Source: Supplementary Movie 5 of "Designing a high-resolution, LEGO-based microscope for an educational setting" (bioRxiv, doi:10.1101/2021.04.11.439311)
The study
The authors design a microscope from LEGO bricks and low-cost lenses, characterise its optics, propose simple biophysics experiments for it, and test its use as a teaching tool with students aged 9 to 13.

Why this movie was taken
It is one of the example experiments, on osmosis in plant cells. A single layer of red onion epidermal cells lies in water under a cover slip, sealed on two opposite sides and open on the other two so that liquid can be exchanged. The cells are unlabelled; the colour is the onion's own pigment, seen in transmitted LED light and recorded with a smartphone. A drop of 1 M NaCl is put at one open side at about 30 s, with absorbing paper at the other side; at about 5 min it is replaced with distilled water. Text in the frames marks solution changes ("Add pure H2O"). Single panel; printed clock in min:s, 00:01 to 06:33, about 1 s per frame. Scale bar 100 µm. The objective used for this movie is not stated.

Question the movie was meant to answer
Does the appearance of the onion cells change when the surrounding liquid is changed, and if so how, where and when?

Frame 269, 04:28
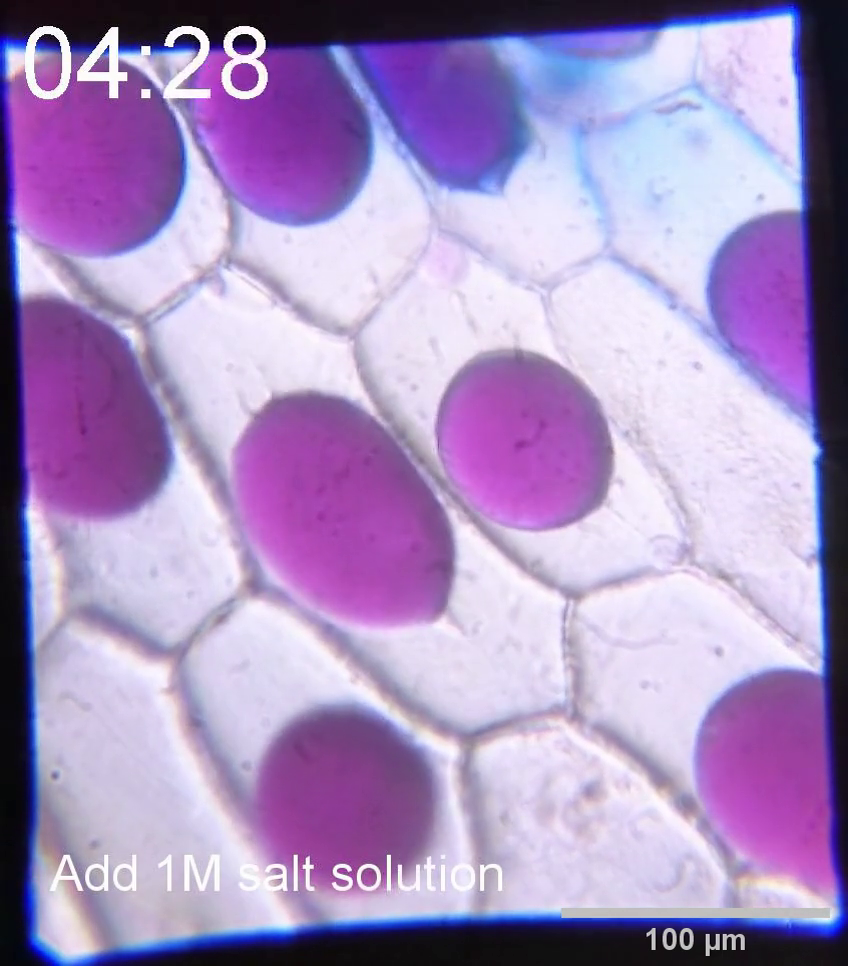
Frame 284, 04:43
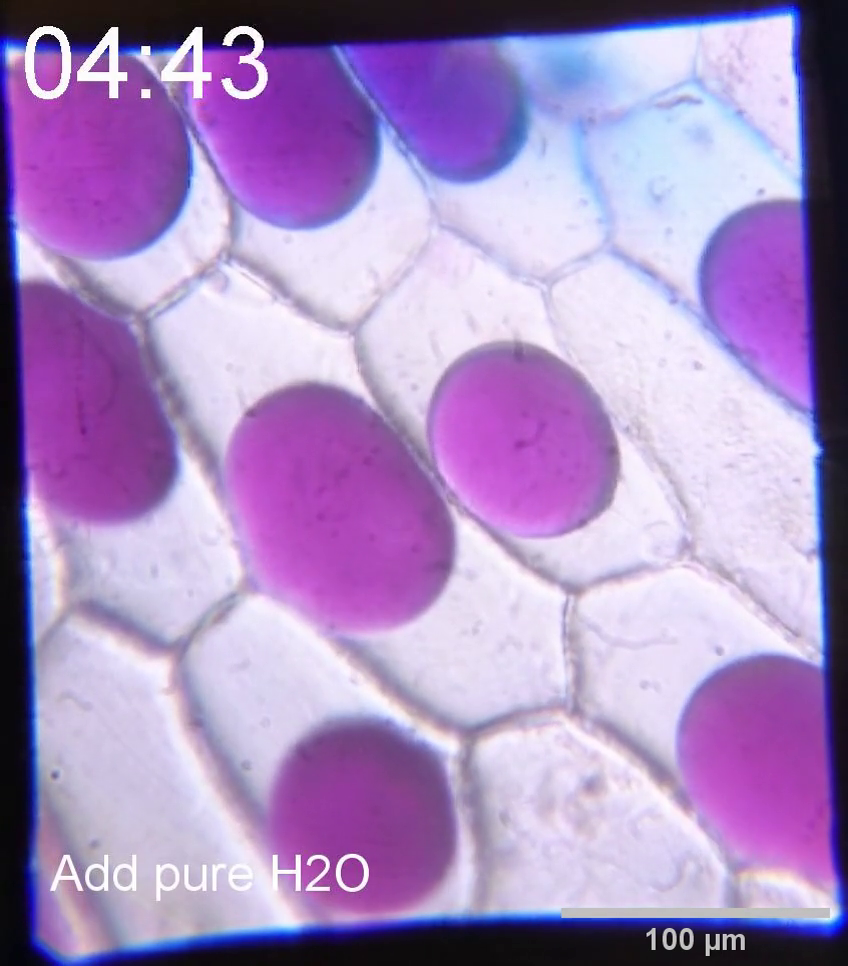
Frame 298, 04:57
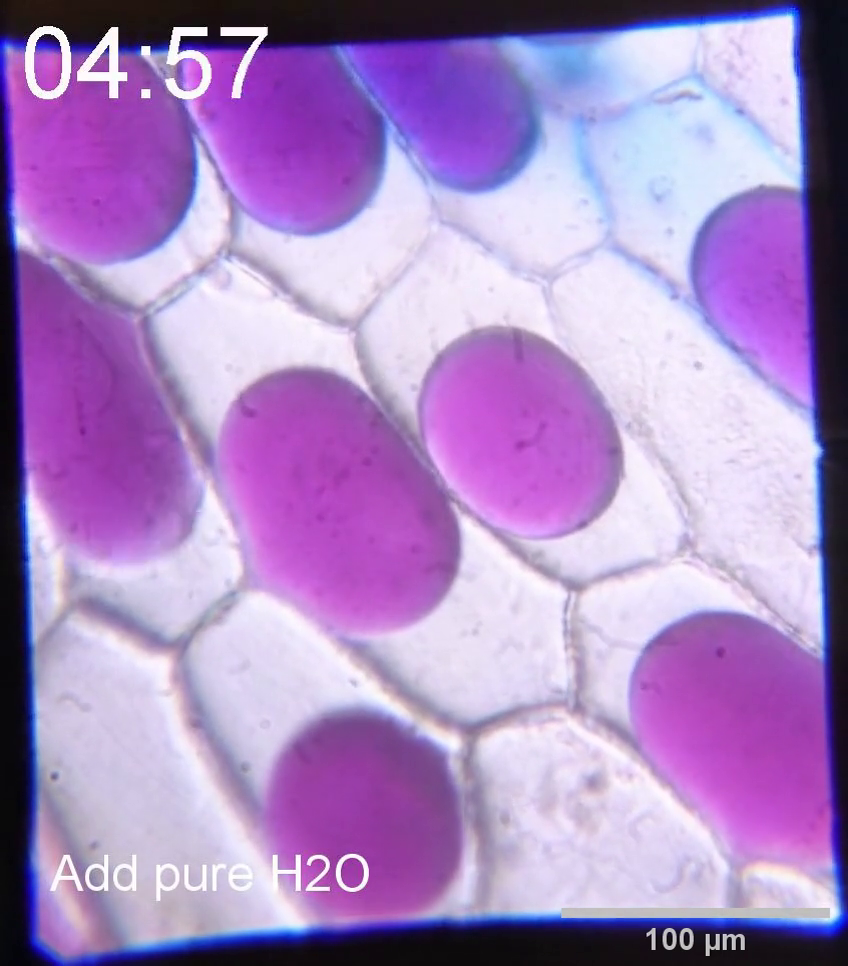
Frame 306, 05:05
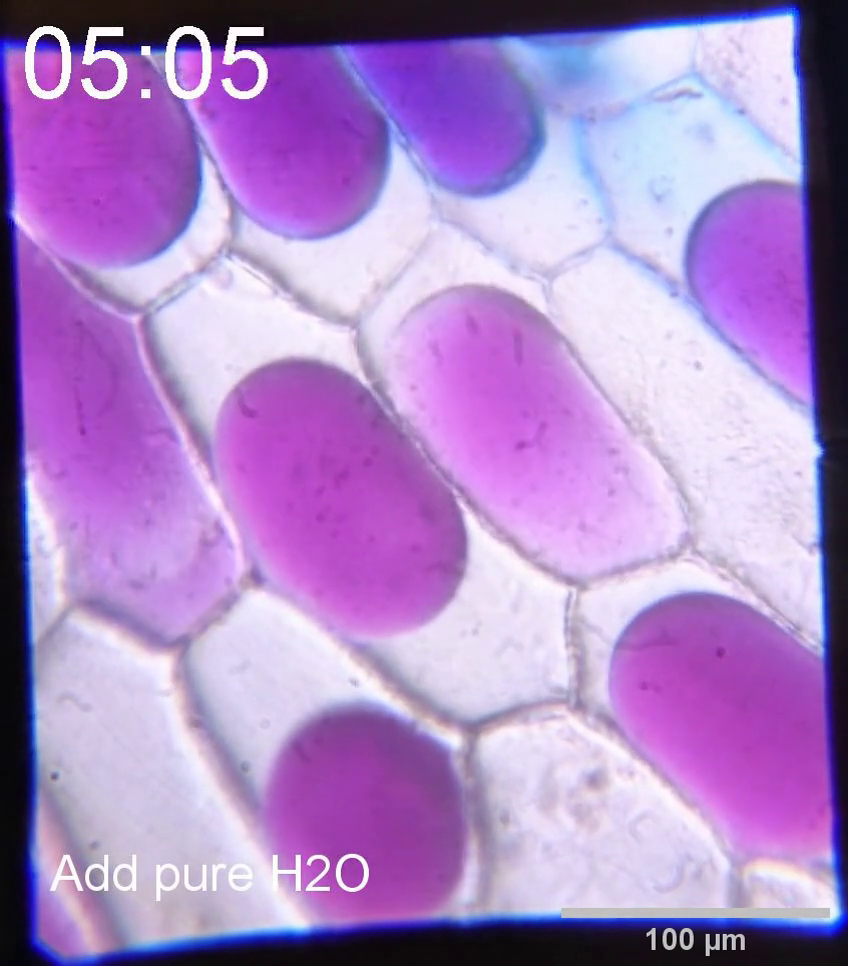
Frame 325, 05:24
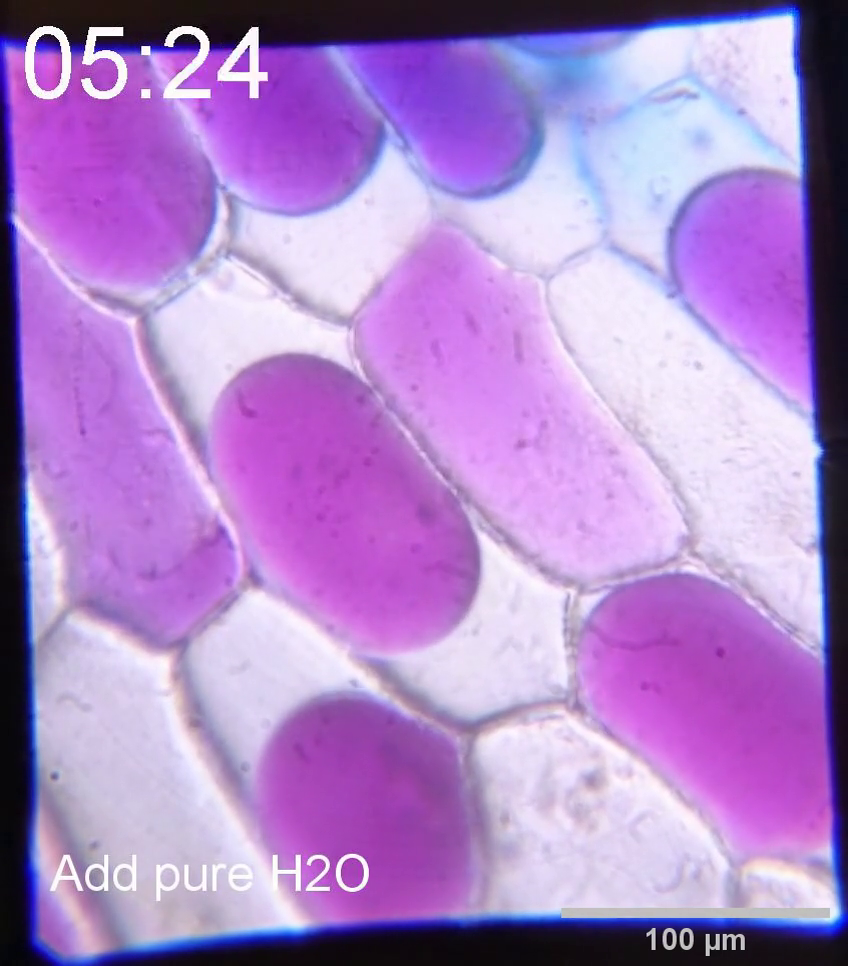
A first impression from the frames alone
Two protoplasts fail while still far smaller than their wall space, as their neighbours re-expand intact. Seen: after slow, smooth swelling the pigmented body suddenly runs forward and pales, from about 04:54 in one cell and 05:01 in the other. Neither had refilled its walls, so wall pressure was not the limit, and other cells grew smoothly to full size. Known: plasma membranes stretch elastically by only a few per cent and otherwise need added membrane. Inference: these two cells probably lost membrane reserve during plasmolysis, so they lysed below their original surface area.

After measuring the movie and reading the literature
Two onion cells burst before refilling their walls
When water replaced the salt, two of nine measured coloured onion cells suddenly gave way and spread diluted pigment through their wall space while still far below full size, while the other seven kept their smooth outlines as they swelled.

Membrane rupture itself cannot be shown here: there is no membrane marker, depth or second experiment. What is seen is that 2 of 9 measured onion cells behave unlike the rest when water replaces salt.

Plasmolysed cells are rounded bags of pigmented sap in roomy wall boxes. The small protoplast grows slowly from 45% to 56% of its cell's area, then from about 05:00 pales at its lower-right pole and fills the box by frame 307-308. The left cell does so about six seconds earlier. Their edges jump to 4-8 µm/s from 0.08-0.33. Six other cells never exceed 2.1; the top-middle cell reads 4.3 on this test, but a zoom shows a smooth outline, no collapse of colour and a passing shadow. Core optical density roughly halves in the two and falls by less than a sixth in the four others quoted.

I infer lysis. In the left cell a granular arc stays fixed with colour on both sides; in the small cell a granular clump appears. The small cell, one of only two fully in view, loses 30% of its green signal by frame 392, 21% of it measured after its box is full; the central cell gains 4% overall. Part of that fall could be a colour change. The left cell's larger fall is not usable, because it is cut by the field edge, and the cut but uncollapsed right-lower cell also falls by about a third. Hue is mixed. A sharp outline that runs on for seconds after paling starts means something outlasts the first leak.

Failure below original membrane area is likely for the one cell that can be modelled: about half the walled surface at any plausible depth, with depth assumed.

Lost membrane reserve is untested. The small cell sheds beads and snaps threads at frames 259-269, but no bead is seen in the left cell, and the central cell reaches a similar modelled area gain and goes on intact. Swelling rate alone fails too: the right-lower cell swelled fastest and did not collapse.

The paper says the cells return to their original volume and mentions no failures, though Fig. 6b at 5:00 shows the left cell paling. The nearest opened work is rupture of isolated beet vacuoles. This is a clear case of a known kind, n = 2 in one peel; its use is as a caution that refilled colour is not proof of recovery.

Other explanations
1. Local damage at a pole where a wall thread tore (about 25% as cause). For: in the small cell paling begins at the lower-right pole, where a thread had snapped some 35 s before. Against: 1 of 2 cells; no such tear or bead seen in the left cell.
2. Only one membrane fails, or plasma membrane first and a freed vacuole then swells (about 15% as the full story). For: sharp racing outline, slow pigment loss. Against: fixed arc with pigment on both sides.
3. Intact but very fast re-expansion (about 5%). For: the intact top-middle cell also has an edge-speed reading of 4.3 µm/s. Against: in the two cells paling starts at the leading end and granular remains follow; the top-middle cell shows no collapse.
4. Faster local dilution as sole cause (under 10%). Against: the right-lower cell had the fastest steady swelling (1.21 µm/s over 275-293) and did not collapse.
5. Drift, focus, bleaching or exposure (under 2%). Against: flat clear-cell control, other cells unaffected in the same frames.
6. Passing out-of-focus shadow: real, but from frame 328 on, over 20 s later.
7. Earlier sickness or salt injury of these two cells: not excluded and not testable here.

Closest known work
Nearest opened: PMC11476917 (passages). Isolated red-beet vacuoles swell and rupture at individual times, most at about 136% volume under fusicoccin. Same: swelling body without wall support ruptures, with variation between individuals. Differs: isolated vacuoles, tens of minutes, hormones and metals. Left as new: only that 2 of 9 cells within one onion peel do this on dilution, filmed at 1 s.
PMC7238208 (passages): moss cells form subprotoplasts and internalise plasma membrane in plasmolysis; no bursting in passages read.
PMC1190192 (passages): proposes tonoplast reserves for return to normal conditions; no rupture in passages read.
PMC4844282, PMC5853952, PMC7284614: plasmolysis and its reversal, Hechtian strands; no burst in passages read.
PMC13312998: wall rupture from excess water uptake; different structure fails.
Recalled, not opened or tested: lysis of contracted protoplasts on dilution before regaining original area (Wolfe and Steponkus) and classical deplasmolysis bursting. Searches did not return them.

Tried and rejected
Thresholded pigment area after failure: the paled zone drops below threshold and area seems to fall; replaced by unthresholded totals. Last-point front tracking saturated on dark wall pixels for left and central cells; replaced by an outward edge test on eleven lines in nine cells. Pigment totals of cells cut by the field edge: rejected, since the uncollapsed right-lower cell rises and falls by a third or more as pigment moves in and out of view. A third failing cell (top-middle; edge 4.3 µm/s, core OD loss 0.008/s): rejected on zoom, outline smooth and end OD kept, though its end slips back then advances unevenly. Hue shift as proof of lost vacuolar acidity: rejected as proof, results mixed.

